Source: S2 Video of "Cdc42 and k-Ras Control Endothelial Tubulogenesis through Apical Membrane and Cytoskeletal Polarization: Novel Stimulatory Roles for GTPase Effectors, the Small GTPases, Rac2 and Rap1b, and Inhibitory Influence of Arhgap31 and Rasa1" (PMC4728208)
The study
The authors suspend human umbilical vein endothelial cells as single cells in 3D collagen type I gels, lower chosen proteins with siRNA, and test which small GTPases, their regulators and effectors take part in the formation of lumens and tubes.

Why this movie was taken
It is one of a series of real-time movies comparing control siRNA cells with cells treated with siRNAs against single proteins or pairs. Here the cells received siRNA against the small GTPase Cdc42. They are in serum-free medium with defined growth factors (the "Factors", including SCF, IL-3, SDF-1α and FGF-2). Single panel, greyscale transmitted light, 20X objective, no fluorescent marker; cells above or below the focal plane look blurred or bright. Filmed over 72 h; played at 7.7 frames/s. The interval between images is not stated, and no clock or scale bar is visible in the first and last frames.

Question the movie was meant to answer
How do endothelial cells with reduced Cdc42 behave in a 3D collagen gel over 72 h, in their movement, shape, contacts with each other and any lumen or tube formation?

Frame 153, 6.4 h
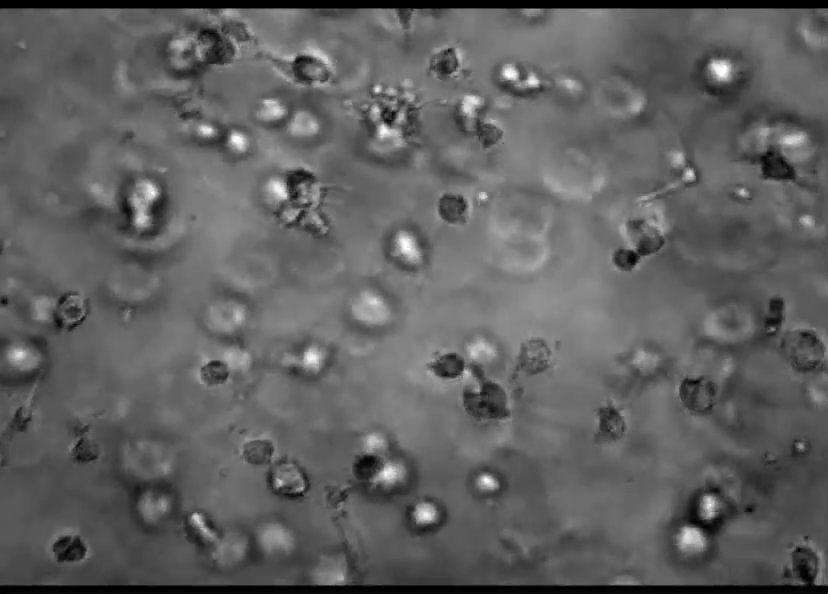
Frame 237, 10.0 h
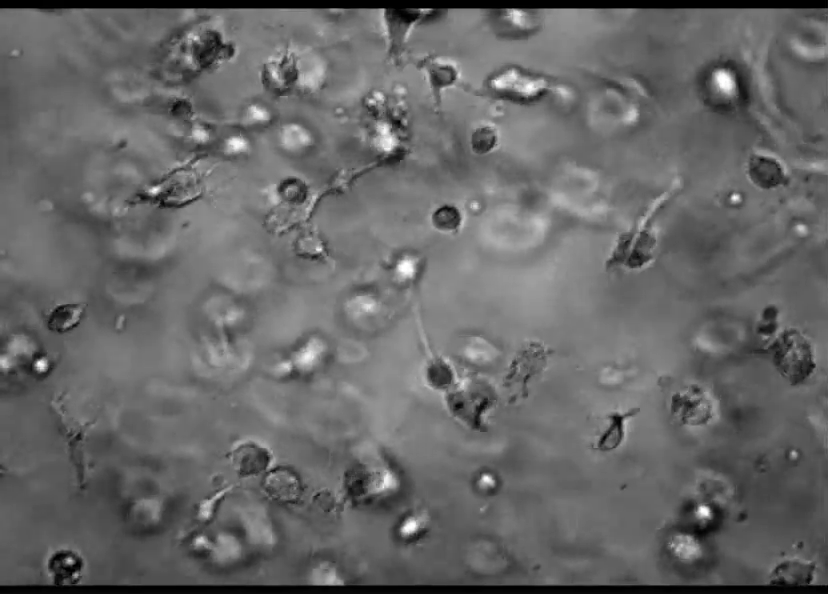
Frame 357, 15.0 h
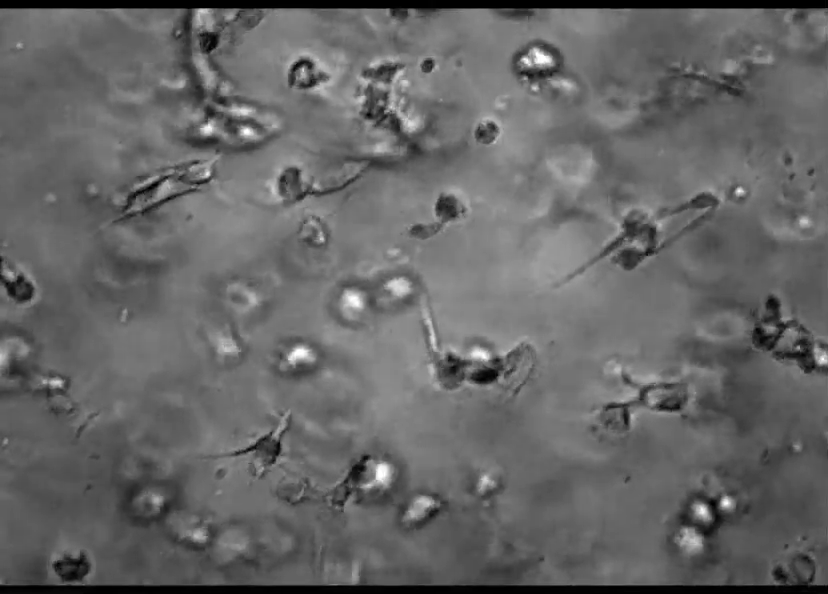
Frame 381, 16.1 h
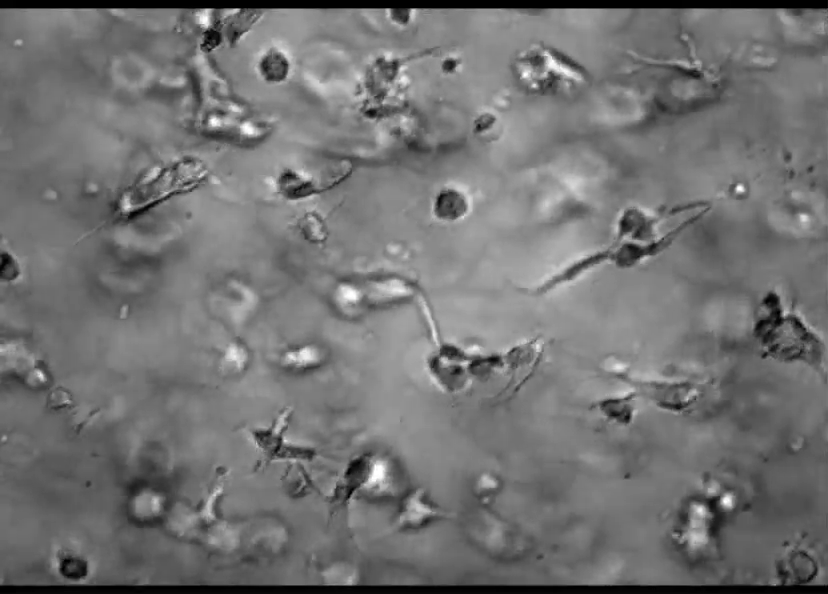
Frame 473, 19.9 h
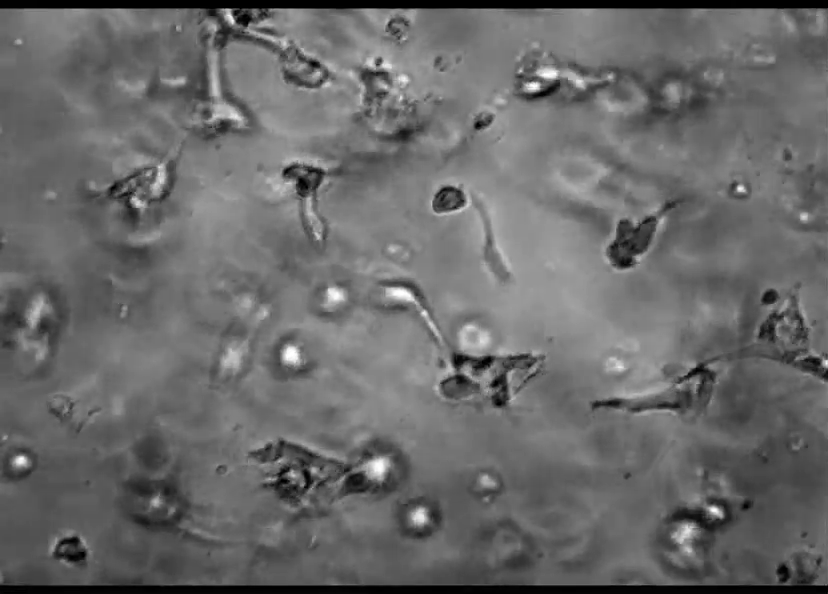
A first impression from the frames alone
A severed branch stays with another cell and is absorbed. Seen: one cell's side branch touches the round cell, loses its base within minutes near 13.8 h, and the freed strand stays beside the round cell, shortens to a lobe by 15 h and is gone by about 16.1 h. Inference: membrane and cytoplasm may have passed from one endothelial cell to another, by trogocytosis-like uptake or fusion. Alternatively the strand belonged to the round cell or had a hidden out-of-plane connection. If real, such transfer could also share siRNA or protein between cells and blur the knockdown.

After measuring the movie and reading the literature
Broken-off cell branch disappears into a neighbouring cell
Once in this movie, a long arm of one blood-vessel cell touched a neighbouring round cell, broke from its own base within about eight minutes, stayed with the neighbour and shrank into its outline over two hours, but the movie cannot show whether it was taken up or merely tucked against it.

The transfer of material cannot be tested here: the movie is one plane, without labels. What can be tested is where the strand came from and where it went, and that part of the observation holds, for one event.

Endothelial cells in collagen extend arms and normally pull them back. Here a side branch budded from a triangular node of the left cell at about 10.8 h, lengthened for three hours towards an isolated round cell, and met a short process of that cell at frame 328. One sampled interval later, 7.6 min, its base had parted from the donor. The free end was thick and blunt where the base had been, the thin end sat on the round cell. This argues strongly against a strand grown from the round cell. The piece shortened from about 98 to 26 px, became a lobe on a neck, and lost its separate outline by frame 382, 16.1 h. Nearby frames are not repeated.

Its fate is open, and several results speak against uptake. Of three detached pieces followed, only this one vanished. A second piece broke off at frames 418-421, reached the same round cell and lay beside it unabsorbed for hours. In the control-siRNA movie a piece detached, shortened and joined another cell, but stayed visible and may have been a whole cell. Later, a tube-shaped body collapsed onto this very round cell until both looked like one, then two bodies showed again. The round cell's outline rose from about 500 px during attachment to about 700 px after merging, but it was about 640 px, at times 688, before contact, and my focus control failed. For uptake stand the smooth neck and the absence of re-emergence in frames 382-448.

I judge close apposition or overlap most likely (about 0.55), uptake or fusion next (about 0.25). Whether the piece lacked a nucleus is unknown: the branch began thin and the donor side kept its bodies, yet a dark mass moved down it before the break. The control event gives no reason to link this to Cdc42; S9 and S10 showed no clear example on coarse viewing only.

The passages I read do not mention it; the nearest words are cells that 'come apart' in S9 and S10. Fig 1, the figure for this experiment, plots vessel area. Fragmentation of a migrating cell and cannibalism of protrusions are known in C. elegans. What remains new is a possible endothelial example, seen once. Two-colour cultures with a nuclear marker would decide.

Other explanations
Ratings answer two separate questions. 
FATE OF THE PIECE (with apposition 0.55): 
1) True uptake or fusion (trogocytosis-like cannibalism or membrane merger), about 0.25. For: smooth neck, body area from about 500 to about 700 px, no re-emergence before 448, internal dark spot. Against: no marker; gain over pre-contact size about 10%; only 1 of 3 pieces vanished; look-alike collapse at 865-1126 shows two bodies again. 
2) Strand belonged to the round cell, about 0.05. Against: it grows from the opposite side for about 3 h and has its blunt end at the donor base. A short process of the round cell to the tip is true at frame 328. 
3) Hidden out-of-plane link to the donor, about 0.1. Not excluded early; against: the free end moves about 55 px away from the donor. 
4) Strand leaves the focal plane rather than shortening, about 0.05. Against: the lobe stays sharp and dark before merging. 
Repeated frames or drift: not supported (nearby debris stays in place). 
NATURE OF THE PIECE (separate question): a complete thin small cell changing partners rather than a fragment, about 0.35. For: projected area comparable to the round body at its largest, and a dark mass moves down the branch before the break (frames 313-331). Against: the donor side keeps its round cell, lower cell and a body on the bridge that retracts to the left cell by 385-400, and the branch began as a thin process.

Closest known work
Nearest opened: PMC10723291 (passages). C. elegans distal tip cell fragments during migration when the Rac pathway is lost, leaving an enucleate membranous patch that still acts; it also cites fragmentation in mammalian cells lacking Rac1. Same: a migrating cell splits off a large piece. Differs: Rac rather than Cdc42, worm, nucleus marked, no uptake by a neighbour in the passages read. 
PMC9536838 (opened passages): C. elegans primordial germ cell lobes are cannibalised and digested by endodermal cells. Same: a large protrusion of one cell ends up with another. Differs: programmed, two cell types, marker-confirmed. 
LEFT AS NEW: only a possible human endothelial example, one event, with uptake unproven. 
Abstract only: PMC4401649 (endothelial self-fusion in pruning); PMC4476149 (nanotubes between endothelial cells); PMC7956485 and PMC8161413 (trogocytosis reviews); PMC10190626 (entosis). No hit in my searches showed a severed endothelial branch passing to another endothelial cell.

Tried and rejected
Went against uptake: second detached piece not absorbed; control piece stays a visible lobe; collapsed body at 865-985 shows as two again; area gain over pre-contact only about 10%. 
Failed or missing tests: volume bookkeeping depends on which baseline is used; area control on other round cells failed, with zeros from segmentation dropout, so there is no focus baseline; strand values after frame 373 are background; a check stopped on a wrong frame number before the S10 close-up, so S10 rests on the coarse scan in a check. No label, nuclear or z test is possible in this movie. 
Rejected: repeated frames and drift; strand grown from the round cell.

